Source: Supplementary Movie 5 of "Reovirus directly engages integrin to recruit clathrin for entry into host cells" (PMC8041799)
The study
The authors use atomic force microscopy and confocal imaging to test whether reovirus interacts with β1 integrin and whether such contact affects clathrin in living cells.

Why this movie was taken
It is one condition in a set comparing different beads. A 400 nm gold nanoparticle coated with T3SA+ IBM-1 reovirus (RGD and KGE motifs of capsid protein λ2 changed to RGA and KGA) is held on a hollow cantilever and pressed with controlled force (500 pN, then 300 pN) onto a living, freshly seeded CHO cell expressing JAM-A, with 2 mM Mn2+. Red: Alexa 647 label on the virus-coated nanoparticle. Green: clathrin light chain tagged with mTagBFP2 (blue protein, shown as green). Panels are unlabelled; by colour, top left is virus, top right clathrin, bottom right the overlay; bottom left is black. One frame per 2.01 s, about 10 min in total, played about 16x. No clock or scale bar is visible in the frames supplied.

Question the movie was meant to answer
Does the clathrin signal around the nanoparticle change during contact, compared with elsewhere in the cell, and if so when?

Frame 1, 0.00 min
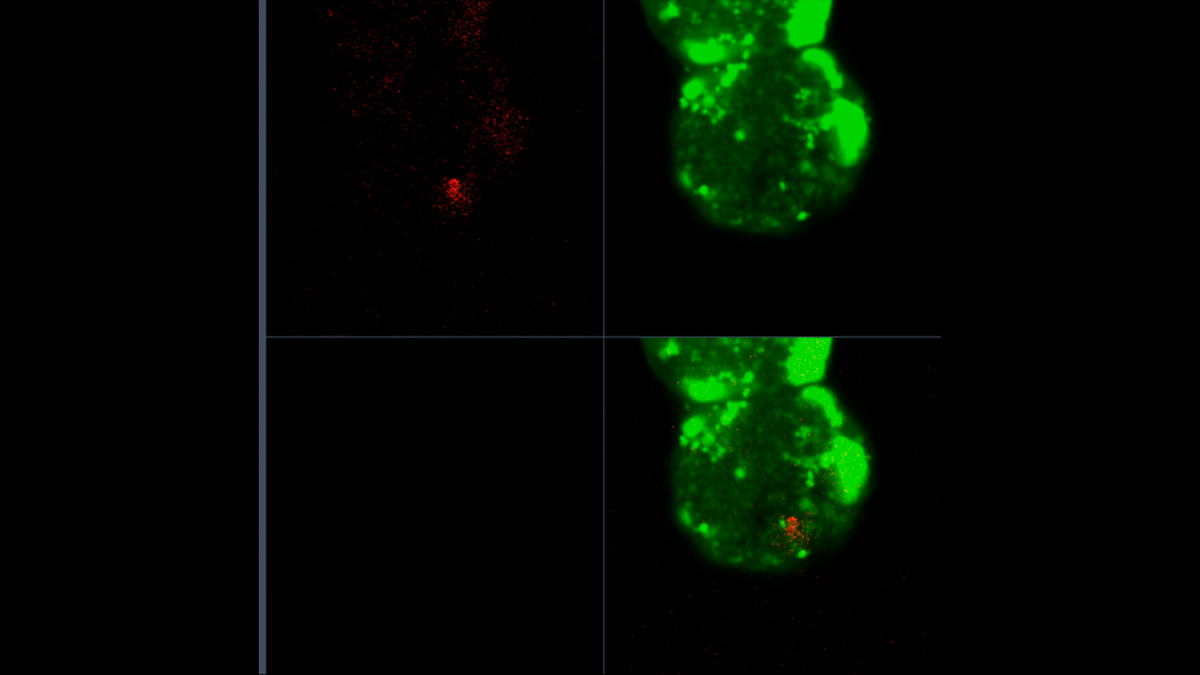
The CHO cell takes in surface cargo by assembling clathrin on the inner face of its plasma membrane, where adaptors link the coat to receptor tails and help bend the membrane into a pit. Reovirus normally attaches through σ1 to sialic acid and JAM-A. Its λ2 RGD and KGE motifs are thought to engage β1 integrin, whose cytoplasmic NPxY motifs can bind endocytic adaptors. Here those λ2 motifs are mutated while Mn2+ keeps integrins in a high-affinity state, so the bead tests whether σ1 attachment and pressing alone alter clathrin. A 400 nm bead is also much larger than a usual coated pit.

At the start, the virus-coated bead lies near the cell's free end, over cytoplasm holding about as much clathrin as the rest, seen as one compact virus spot; the image cannot tell whether it has touched the membrane. Clathrin light chain is spread dimly through the cytoplasm, with scattered puncta and masses along one flank and at the constriction with a neighbouring cell or lobe, probably overexpressed or internal pools and bright enough to saturate. One small punctum already sits at one edge of the bead's label, a diffuse rounded clathrin body at the opposite edge and another punctum at the nearby margin, so none can yet be credited to contact. Faint virus-channel signal over the brightest masses is probably bleed-through, not virus.

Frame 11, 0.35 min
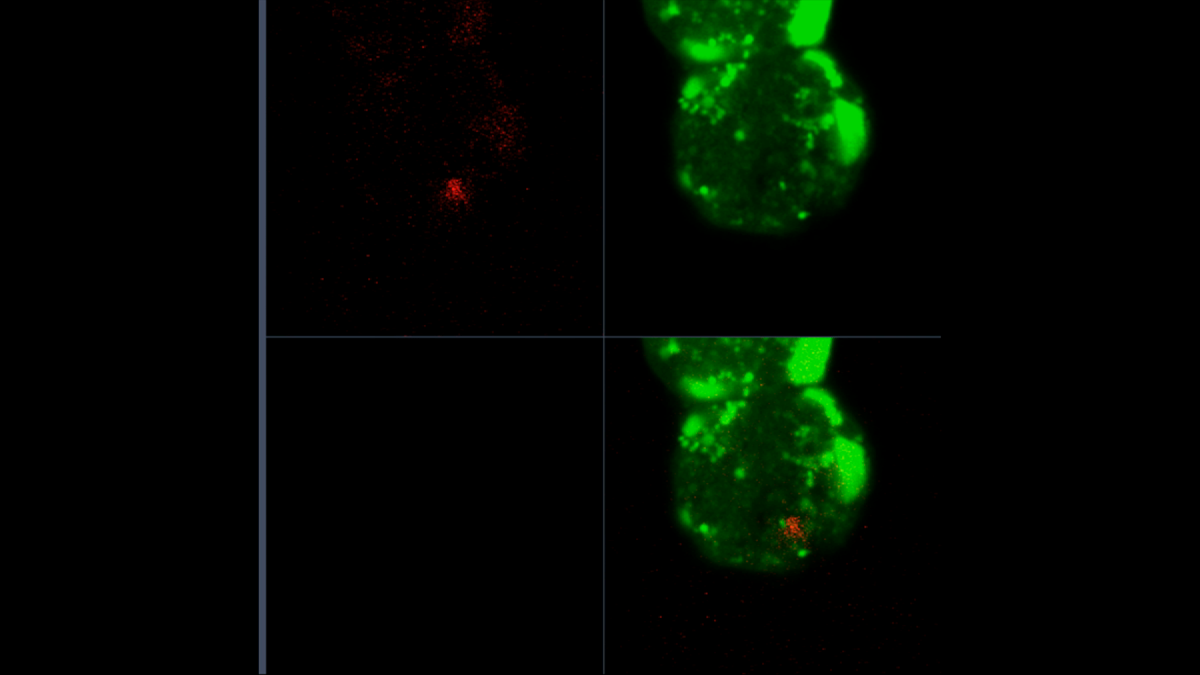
The cell has not visibly recruited clathrin to the virus-coated bead in these first 21 s. The bead's label stays at one site, as expected for a particle held by the cantilever, and the small clathrin punctum beside it dims slightly without spreading into a ring or patch. The nearby margin punctum, the diffuse body at the label's other edge and the puncta far from the bead also persist in place, so the bead site behaves no differently from the rest of the cell.

In other mammalian cells, coated pits commonly take about 30 to 120 s to assemble and pinch off, so this interval is too short to rule out a slower response. It also cannot separate lasting pits or plaques from clathrin-coated endosomes. Clathrin signal has already dropped by about 15% throughout the cell, under the bead as much as elsewhere. Bleaching of the tag explains an even loss like this better than clathrin moving toward the virus, and it can also make the saturated masses look slightly smaller.

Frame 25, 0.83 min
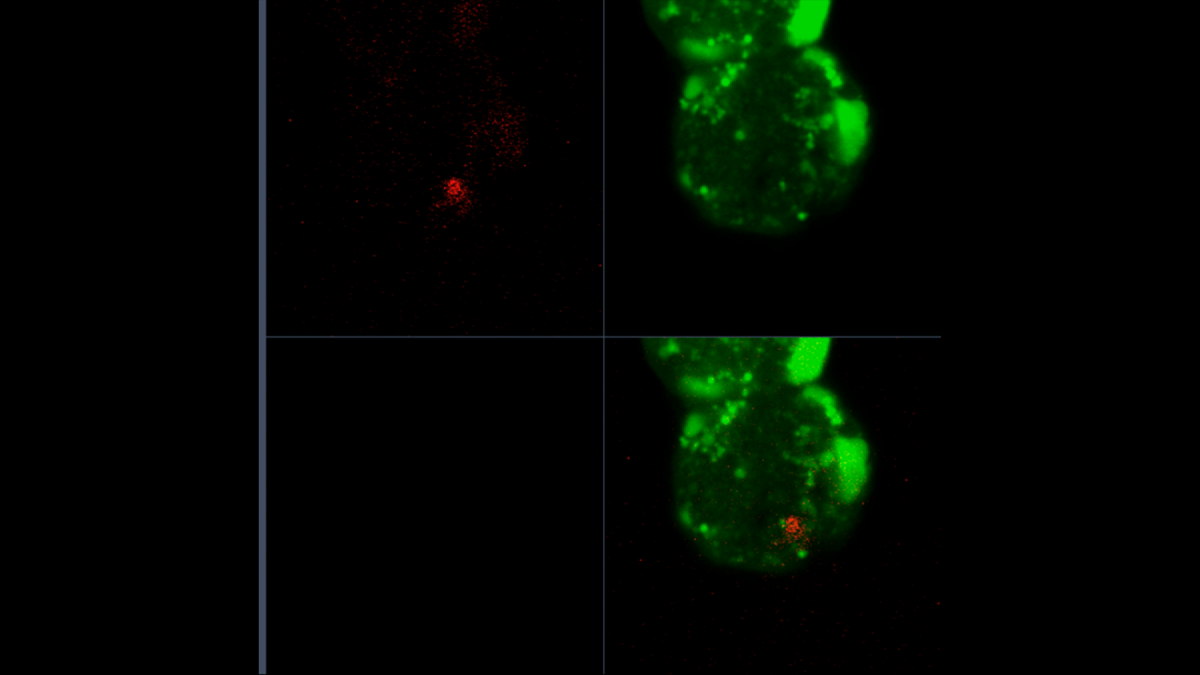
The cell still shows no clathrin response to the virus-coated bead after 50 s. The bead stays at the same site, and the punctum beside it stays small while losing about 30% of its starting contrast, with no new clathrin patch or ring forming around the label. The margin punctum, the diffuse body beside the bead and several distant puncta also hold their positions, so nothing sets the contact region apart from the rest of the cell.

Because these puncta have lasted most of a minute without moving, they are probably slow or stalled coats, or clathrin on tethered endosomes, rather than short-lived pits or carriers being transported. With λ2's integrin motifs mutated, weak adaptor recruitment under the bead would fit this quiet membrane, but a delayed response remains possible and one condition cannot show the cause.

The cytoplasm has also lost about 30% of its clathrin signal since the start, while outlines stay sharp. That now favours bleaching of the mTagBFP2 tag over a focus change or clathrin moving to the bead. Away from the bead, the upper end of the bright flank mass begins to bulge outward, probably as the soft cell edge adjusts.

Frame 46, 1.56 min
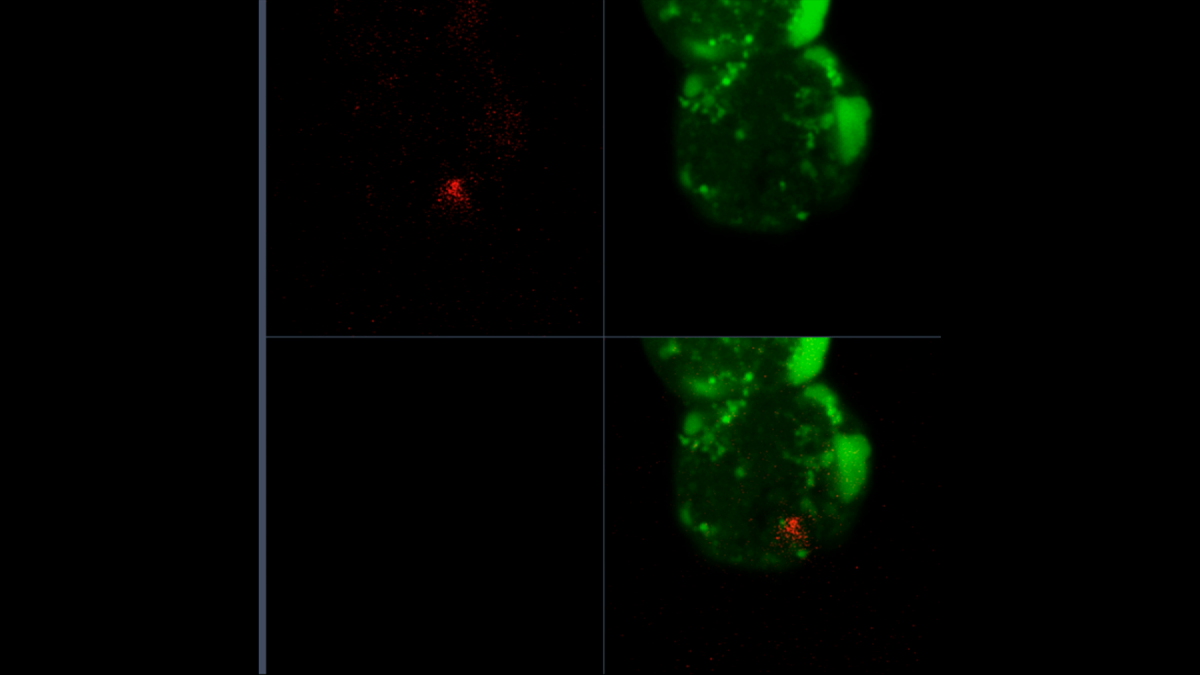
The cell loses a clathrin-bearing structure beside the virus-coated bead but gathers none there. At about 0.9 min the diffuse rounded body at the label's edge, roughly a twentieth of the cell's width, disappears within one 2 s frame, while the bead and the puncta around it stay put. Bleaching could not remove one structure so abruptly; an endosome or other compartment probably slipped out of the imaged plane or collapsed. It was there from the first frame, so its loss is not a recruitment event, and nothing shows that the bead caused it.

The bead-side punctum stays small and fixed, and it dims along with the margin punctum, distant ones and the cytoplasm to roughly half the starting signal, as cell-wide bleaching would do. The watch now covers much of the usual coated-pit lifetime known from other mammalian cells. A pit started by early contact would probably have become visible by now, unless firm attachment came late or the signal was too weak to detect. The long-lived puncta increasingly resemble plaques or tethered endosomes.

Away from the bead, the upper end of the bright flank mass bulges outward by about 3 to 4% of the cell's width. This is probably a soft lobe or clathrin-rich pool deforming as the freshly seeded cell adjusts its cortex, with no visible link to the bead.

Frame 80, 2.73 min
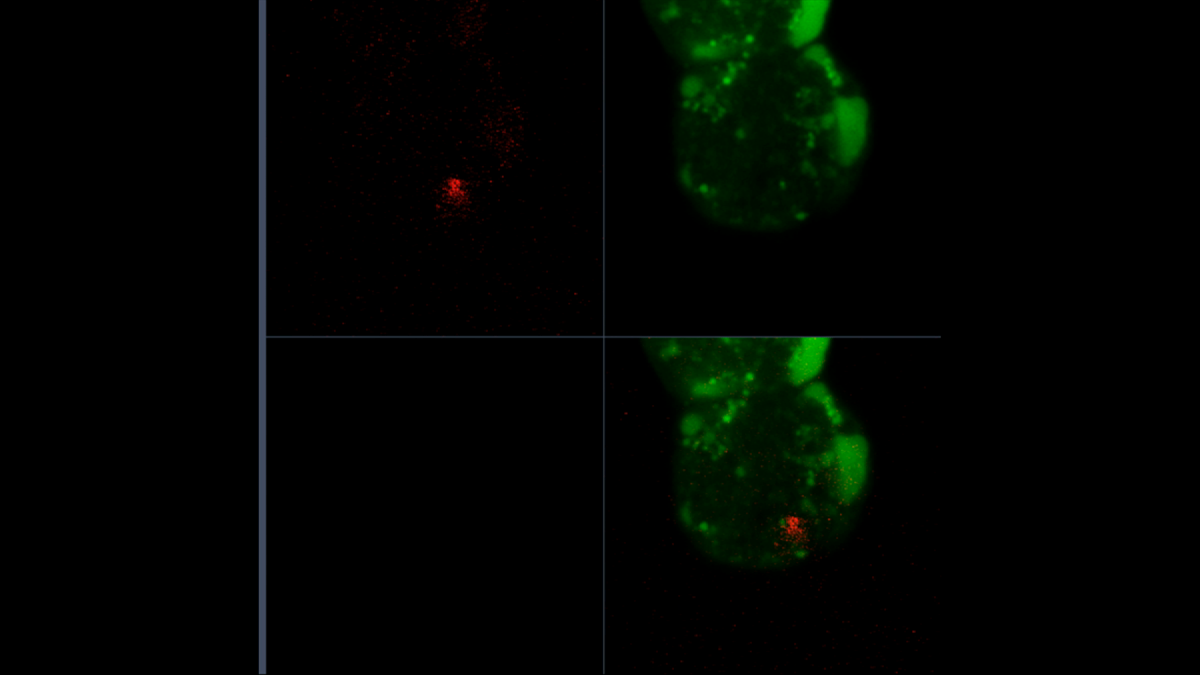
The cell still builds no visible clathrin coat at the virus-coated bead. The virus label stays at one site, and the bead-side punctum remains a small dot, with no ring or patch forming around it. A faint new punctum does emerge at about 2 to 2.5 min, clearly outside the label and apart from the bead by about an eighth of the cell's width. It is probably part of ordinary clathrin turnover, since other puncta also come and go while most persist. At 2.7 min, the watch exceeds the lifetime of most coated pits known from other cells. A response at the usual pace from the first frames would probably have shown by now, although a coat slowed by the large bead, or one forming after later contact, is still possible.

Clathrin signal keeps falling, to about 40% of its starting level in the cytoplasm, and just as far under the bead. This shared loss fits continued bleaching and gives no sign that the bead draws clathrin from the rest of the cell.

The puncta that persist in place now look even less like ordinary short-lived pits. The flank mass peaks in its outward bulge near 1.5 min and then begins to draw back, keeping most of the bulge so far. This slow change fits a soft lobe or compartment deforming, with no visible tie to the bead.

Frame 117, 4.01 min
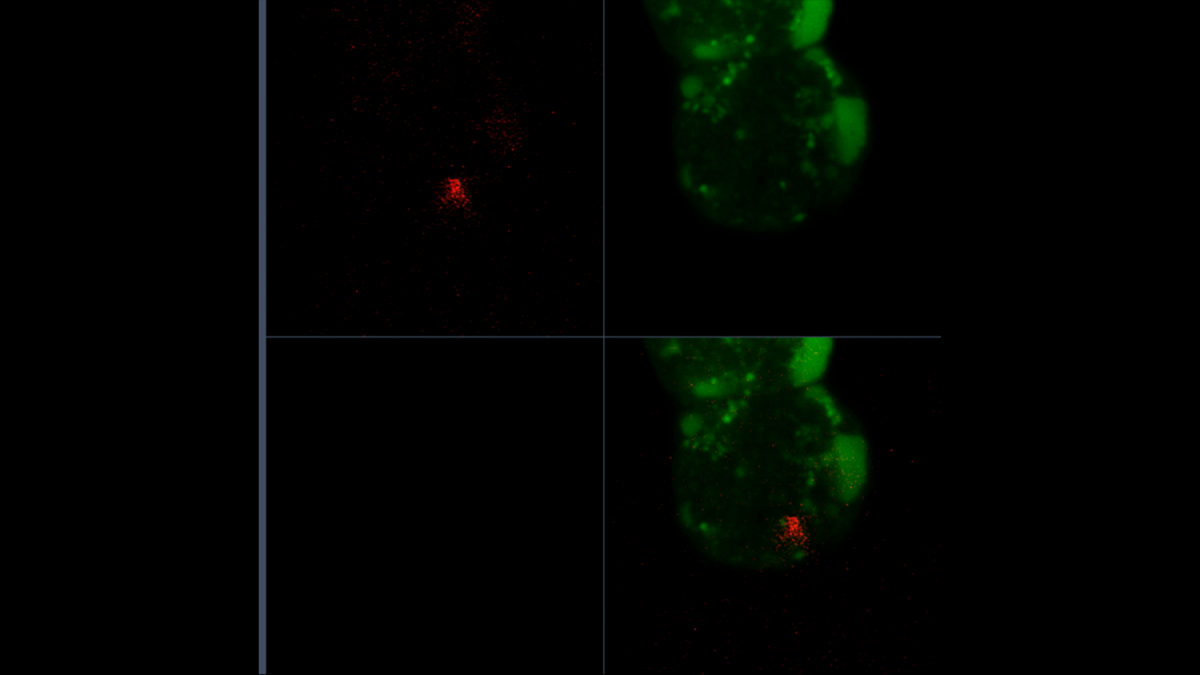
The cell shows no visible clathrin response to the virus-coated bead at 4.0 min. The bead-side punctum stays a small dot in the same place, and no ring or patch forms around the virus label. That label is also steady, so the coated particle remains in place with no sign of virus being carried off into the cell.

Clathrin signal fades further in the bright masses, cytoplasm and puncta alike. The nearby margin punctum becomes faint, but distant puncta dim too, so bleaching explains this better than local coat loss. The neighbouring lobe beyond the constriction shifts very slightly while the bead-bearing part holds still, probably a small cortical adjustment unrelated to the bead.

A slow response is now less likely, though falling signal makes weak recruitment harder to detect. The quiet membrane fits loss of λ2–integrin engagement, but poor contact would look the same.

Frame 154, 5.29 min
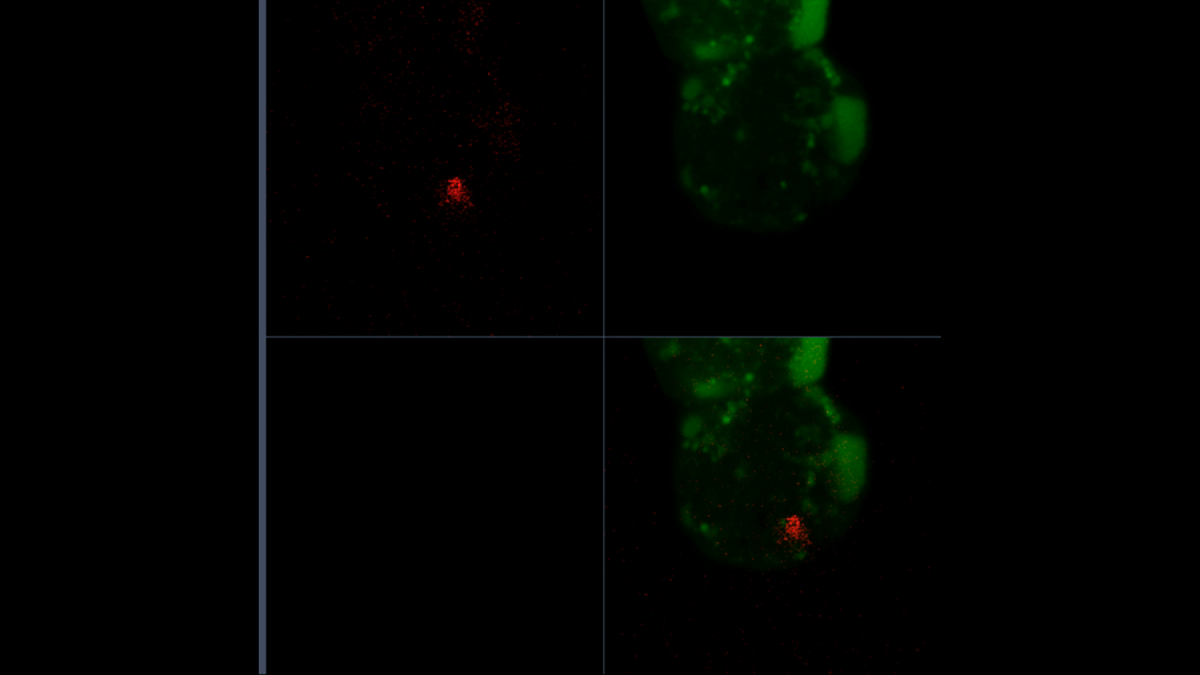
The cell still shows no visible clathrin response to the virus-coated bead at 5.3 min. The bead stays in place with steady virus label, and the bead-side punctum remains a small dot with no ring or patch around it. The cell has now passed several usual coated-pit lifetimes without a visible new coat here, so σ1 attachment and pressing, if contact is firm, do not appear sufficient to draw in a lasting clathrin coat. Brief or faint coats could still be missed.

Clathrin signal in the cytoplasm falls by another fifth or so, to under a quarter of its starting level, and the bead site falls with it, continuing the bleaching. The puncta near and far from the bead mostly keep their places, as expected for long-lived plaques or tethered endosomes.

In the neighbouring lobe, the bright mass at the constriction draws in slightly along its outer edge while the bead-bearing part holds its outline. The lobe is probably still making small cortical adjustments, with no visible link to the bead.

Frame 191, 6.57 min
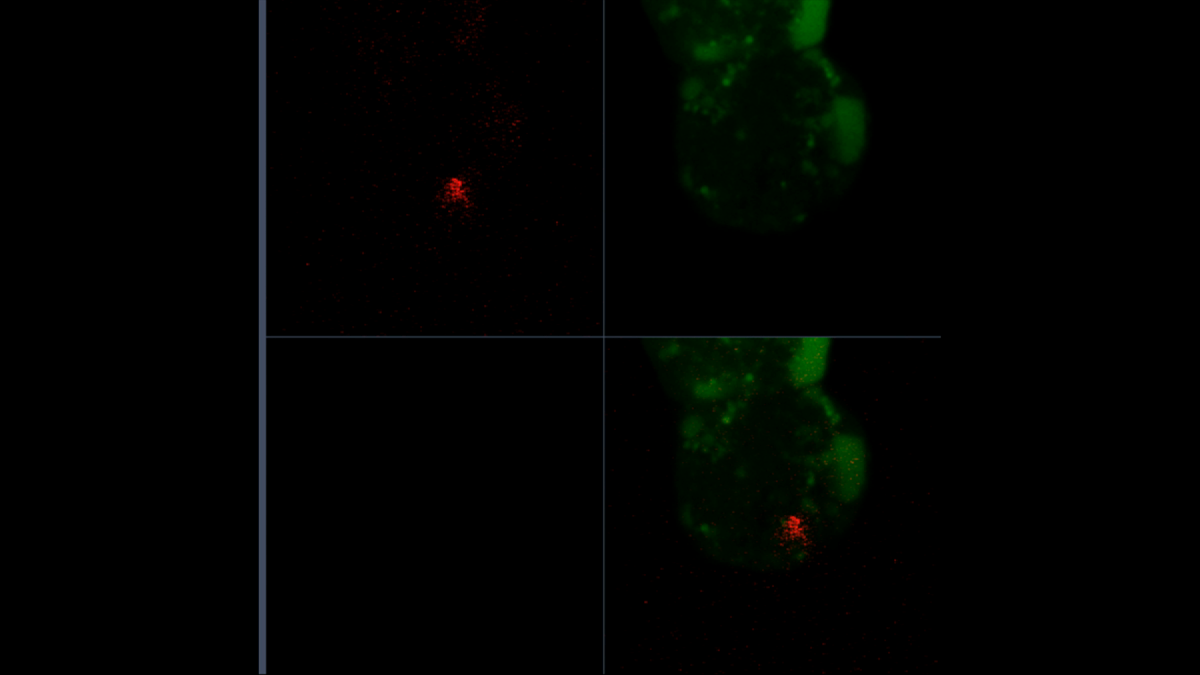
The cell still leaves the virus-coated bead without a visible clathrin coat at 6.6 min. The bead-side punctum stays a small, fixed dot, and no ring or patch forms around the steady virus label. Clathrin loses about another fifth of its remaining signal, under the bead and across the cytoplasm alike, so bleaching continues and nothing singles out the bead site. The cell outline and the flank mass hold nearly still, so the small cortical adjustments have quietened for now.

This quiet site is compatible with attachment through JAM-A alone. In other cells, reovirus still infects when JAM-A lacks its cytoplasmic tail, which suggests that JAM-A serves mainly as an anchor and another receptor, such as β1 integrin, supplies the uptake signal. With λ2's integrin motifs mutated, that second step is probably weak here. Loose contact, or a coat too faint for the bleached tag to reveal, would look the same.

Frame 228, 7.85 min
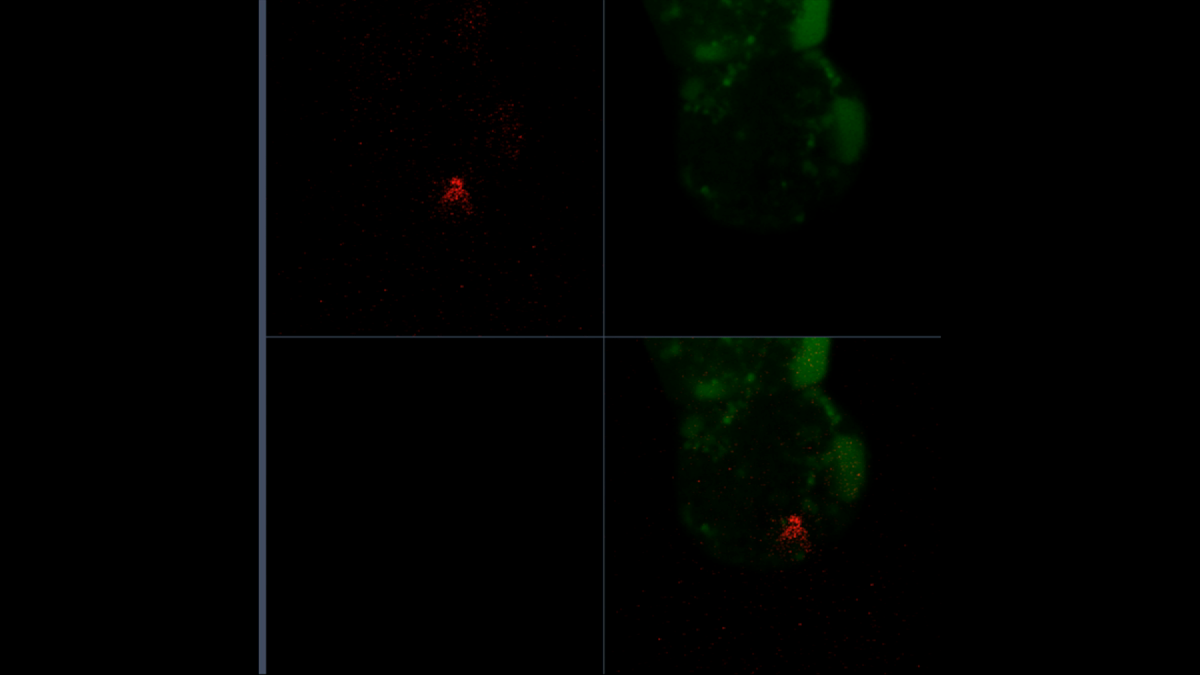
The cell still has no visible clathrin coat at the virus-coated bead at 7.9 min. The bead-side punctum stays a small dot at the edge of a virus label that keeps its place, and it gains nothing over the margin punctum or those farther away. Clathrin signal drops by another fifth or so across the cell, to about 14% of its starting level in the cytoplasm and much the same under the bead, while the cell outline and flank mass hold still.

Mn2+ should be holding β1 integrins in their high-affinity state throughout, so activation without a matching λ2 ligand does not appear enough to concentrate clathrin here. Ligand binding would probably also be needed to cluster integrins under the bead, giving their tails enough local density to hold adaptors and seed a coat. The movie does not show integrins, so this remains an inference, and weak contact would still look the same.

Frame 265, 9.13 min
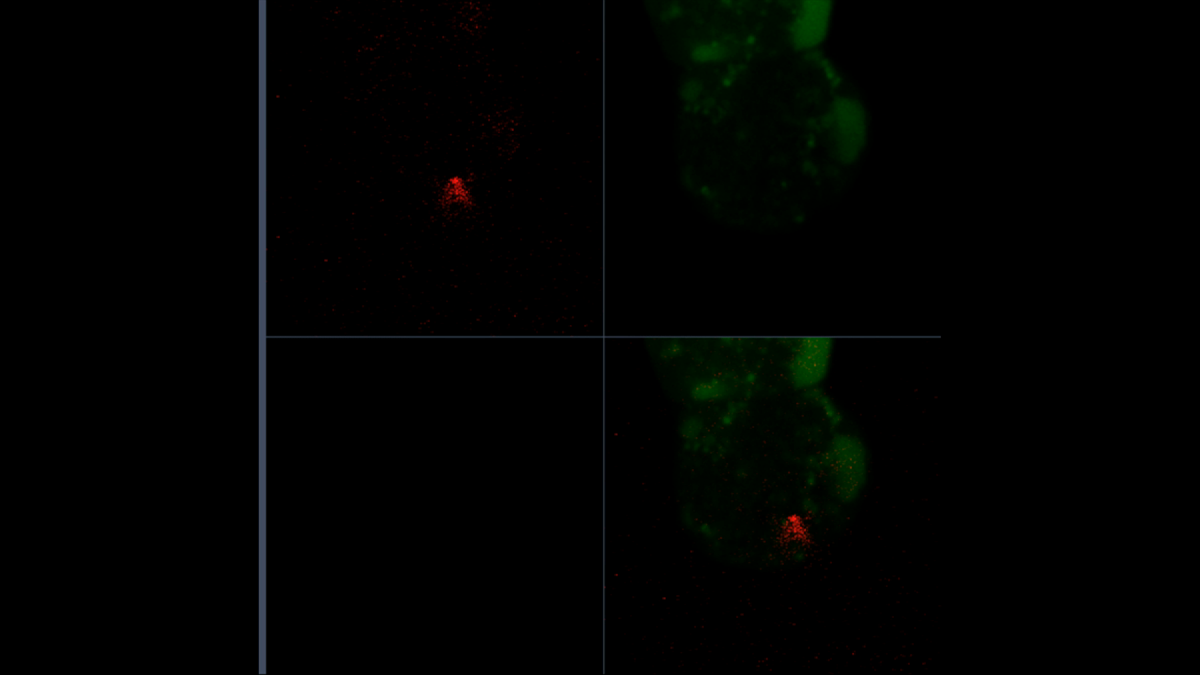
The cell still shows no visible clathrin recruitment to the virus-coated bead at 9.1 min. The bead-side punctum remains a small dot within the edge of the steady virus label, and the margin punctum and many distant ones keep their places. Clathrin signal loses almost another fifth of what remained, near the bead and away from it, and the cell outline and flank mass stay nearly still.

Puncta that last more than nine minutes outlive ordinary coated pits, which average about a minute in other cells. Flat clathrin plaques can last that long, but they form on the adherent face of the cell (PMC2731173), whereas this bead is pressed from above. If the imaged plane lies near the bead, clathrin held on internal compartments such as endosomes is the likelier identity. Either way, the cell probably still holds assembled clathrin elsewhere, without adding detectable coat at the bead.

One limit deserves more weight: the virus label looks several times wider than 400 nm if this cell has a typical CHO width. The bead may lie outside the imaged plane, so a thin coat at its contact point could be missed.

